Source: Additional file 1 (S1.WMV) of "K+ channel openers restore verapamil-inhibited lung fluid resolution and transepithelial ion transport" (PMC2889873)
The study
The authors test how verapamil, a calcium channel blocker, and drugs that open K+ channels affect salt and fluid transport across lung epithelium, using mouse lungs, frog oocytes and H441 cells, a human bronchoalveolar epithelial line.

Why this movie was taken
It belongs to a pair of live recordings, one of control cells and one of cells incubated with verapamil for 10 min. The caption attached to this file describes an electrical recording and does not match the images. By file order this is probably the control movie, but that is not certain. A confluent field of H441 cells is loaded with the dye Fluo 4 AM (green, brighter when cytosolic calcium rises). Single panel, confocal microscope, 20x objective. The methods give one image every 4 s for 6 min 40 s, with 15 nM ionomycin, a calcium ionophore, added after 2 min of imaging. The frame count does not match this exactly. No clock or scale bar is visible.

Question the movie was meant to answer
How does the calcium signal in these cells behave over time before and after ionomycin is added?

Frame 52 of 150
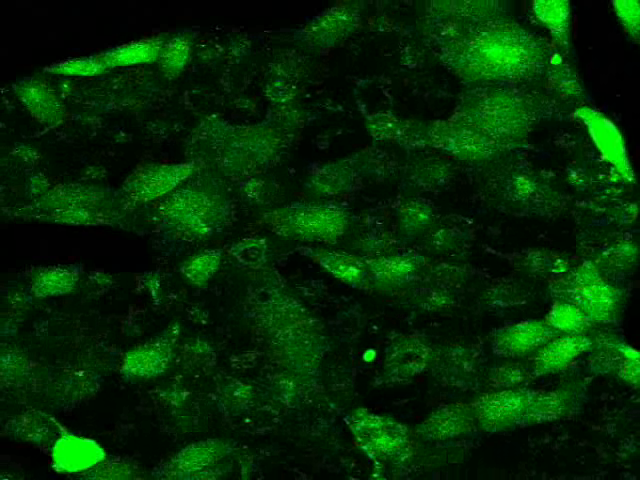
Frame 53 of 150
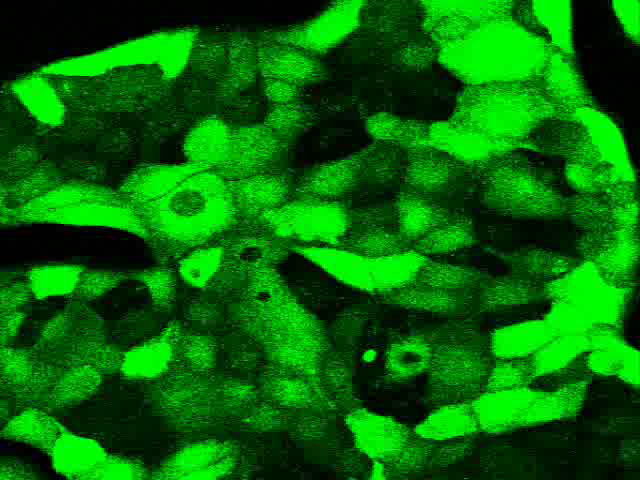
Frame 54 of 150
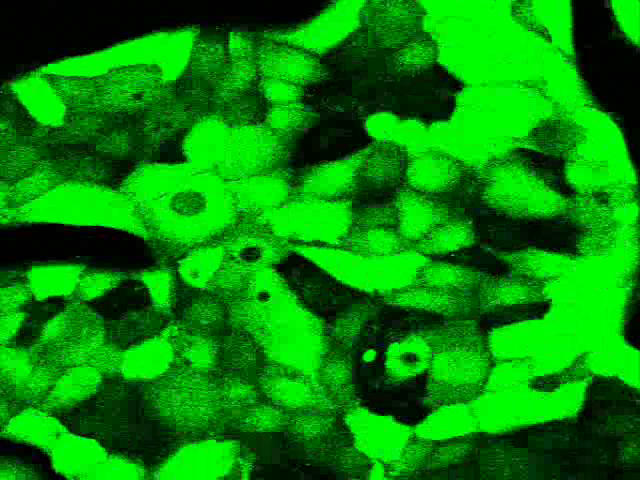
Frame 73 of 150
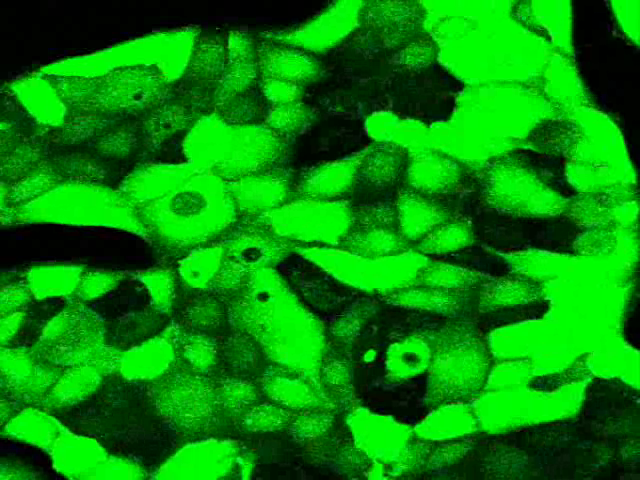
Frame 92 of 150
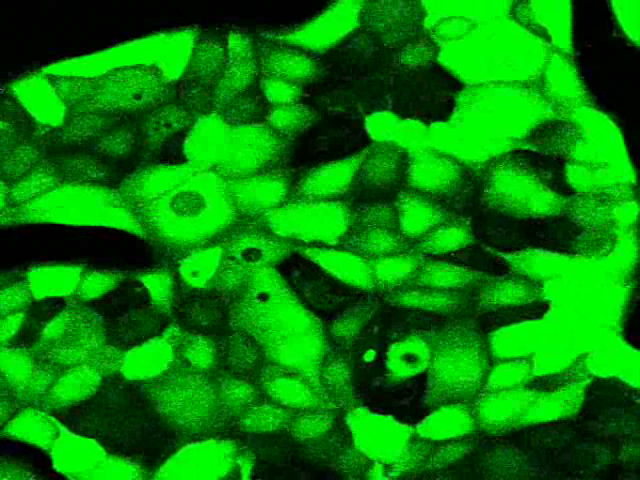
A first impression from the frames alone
Dye-filled puncta present throughout rest are lost when the sheet rises and do not return as it dims. The frames show sharp bright puncta holding their places from frame 1 to 52. They are only faintly traceable at 53, then are replaced by a smooth signal. Saturation cannot fully hide this, because part of the region is only moderately lit after the rise and in late frames, yet the puncta do not reappear there. Inference: ionomycin may have released calcium from dye-containing organelles, or high calcium may have triggered their exocytosis. Distal-airway-like cells can hold secretory organelles, and calcium can drive their release. A small focus shift during drug addition is the main competitor and would also make the size of the jump uncertain.

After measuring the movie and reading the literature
Most bright dots are hidden, not lost
Small bright dots in dye-loaded lung cells seem to vanish when an ionophore raises calcium, but most are hidden by the bright, clipped cell signal: of 15 hidden dots whose cells later dimmed enough to look, 10 regained more than half of their contrast, though dots are on average weaker than hiding alone predicts.

The question was whether dye-bright dots in resting H441 cells are lost when ionomycin raises calcium, as if organelles had emptied or been secreted.

What cannot be tested here comes first. There is no z-stack, vehicle addition, organelle marker or raw file, so axial focus, dot identity and the display curve are unknown. One test also went against a simple masking account: dots pasted onto brightness-matched sites should keep about 95% of their contrast in dim surroundings and 92-103% in intermediate ones, but real dots keep 73-75% and 60-71%. Some weakening is therefore unexplained.

The dots are real and stable at rest: 134 were found, and 98-100% keep more than half of their contrast later in the rest period. At frames 53-54 the field brightens about three-fold and pixels at the display ceiling rise from 0.6% to 17%. Sixty-six of the 134 dots then become invisible against a surround above 200 grey levels.

The claim that they do not return fails as a general statement. Of those 66, 15 end in a surround dim enough to judge well; 10 of 15 have more than half of their contrast and all 15 more than a quarter, against 13% of matched sites passing the half mark. In intermediate surroundings the result is weaker, 9 of 19 against 34%. The other 32 stay too bright to judge. The clearest case is a cell near y125,x380, where a dot goes from contrast 98 to 1 and back to 83 in place as the cell dims. Across all dots with dim surroundings at the end, 52 of 65 keep more than half.

In the named region the picture is mixed. One of 11 dots never goes, two partly return, several remain near the ceiling, and four are weak despite headroom. Across the field, 7 of 100 dots with surround below 200 are below a quarter late.

The second movie, whose slow smaller rise fits verapamil in Fig. 10, shows no abrupt loss, but its dots also fade to 0.69 by the end, so some fading needs no calcium step.

I conclude that masking is the main cause, with about 80% confidence. Partial emptying, slight defocus or video coding could explain the rest. Wholesale secretion is unlikely: lamellar-body exocytosis is exceptionally slow in primary type II cells, a different cell type. The source shows whole-signal traces only; S3.PDF is an unrelated electrical trace, confirming shifted captions.

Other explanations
1. Wholesale exocytosis: about 0.02. Against: same-place persistence or return. PMC2882333 calls lamellar-body exocytosis exceptionally slow and PMC2821907 cites ~8% surfactant secreted under stimulation, both in primary type II cells, not H441. For: single lost dots fit.
2. Partial calcium or dye loss from dots: about 0.15 as a real contributor to the 20-40% extra weakening, about 0.03 as cause of general disappearance. For: weakening is already present in frames 54-60. Against: not separable from coding or defocus; S2 also declines late to 0.69.
3. Small axial focus or cell-shape change: about 0.10 as main cause, plausible contributor. In-plane shift <=0.2 px does not test axial focus. One dark hole stays similar in size (221 px at rest, 167-227 after) but its centroid moves ~3 px, and the debris fiducial failed, so focus is not excluded.
4. Video coding/display compression: likely contributor. Frame 53 is blocky; every third frame nearly repeats.

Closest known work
PMC2882333 (opened, passages), nearest: Fluo-4/Fura-2 with FM 1-43 or darkfield during lamellar-body fusion in rat type II cells. Same: lung epithelium, calcium dye. Differs: independent fusion markers, ATP/PMA, slow events. PMC2821907 (opened, passages): lamellar bodies hold calcium; ionophore A23187 stimulates secretion; quinacrine and radiolabel, not H441. PMC8755444 (title and abstract only): calcium-dependent lysosome exocytosis in epithelium. PMC2835761 (opened, no matching passage). AM-dye compartmentalisation is established knowledge, not found in an opened paper. Nothing biological is left as new; what is left is a masking account of this one movie.

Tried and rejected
465 loose peaks with patch correlation: confounded by cell-scale brightness. First paste-in test (47-51% pass against 43-54% of real dots) was not matched for surround; the matched version shows real dots weaker, so the earlier 'same as pasted' conclusion is withdrawn. Debris spot and edge profiles as focus tests: failed.

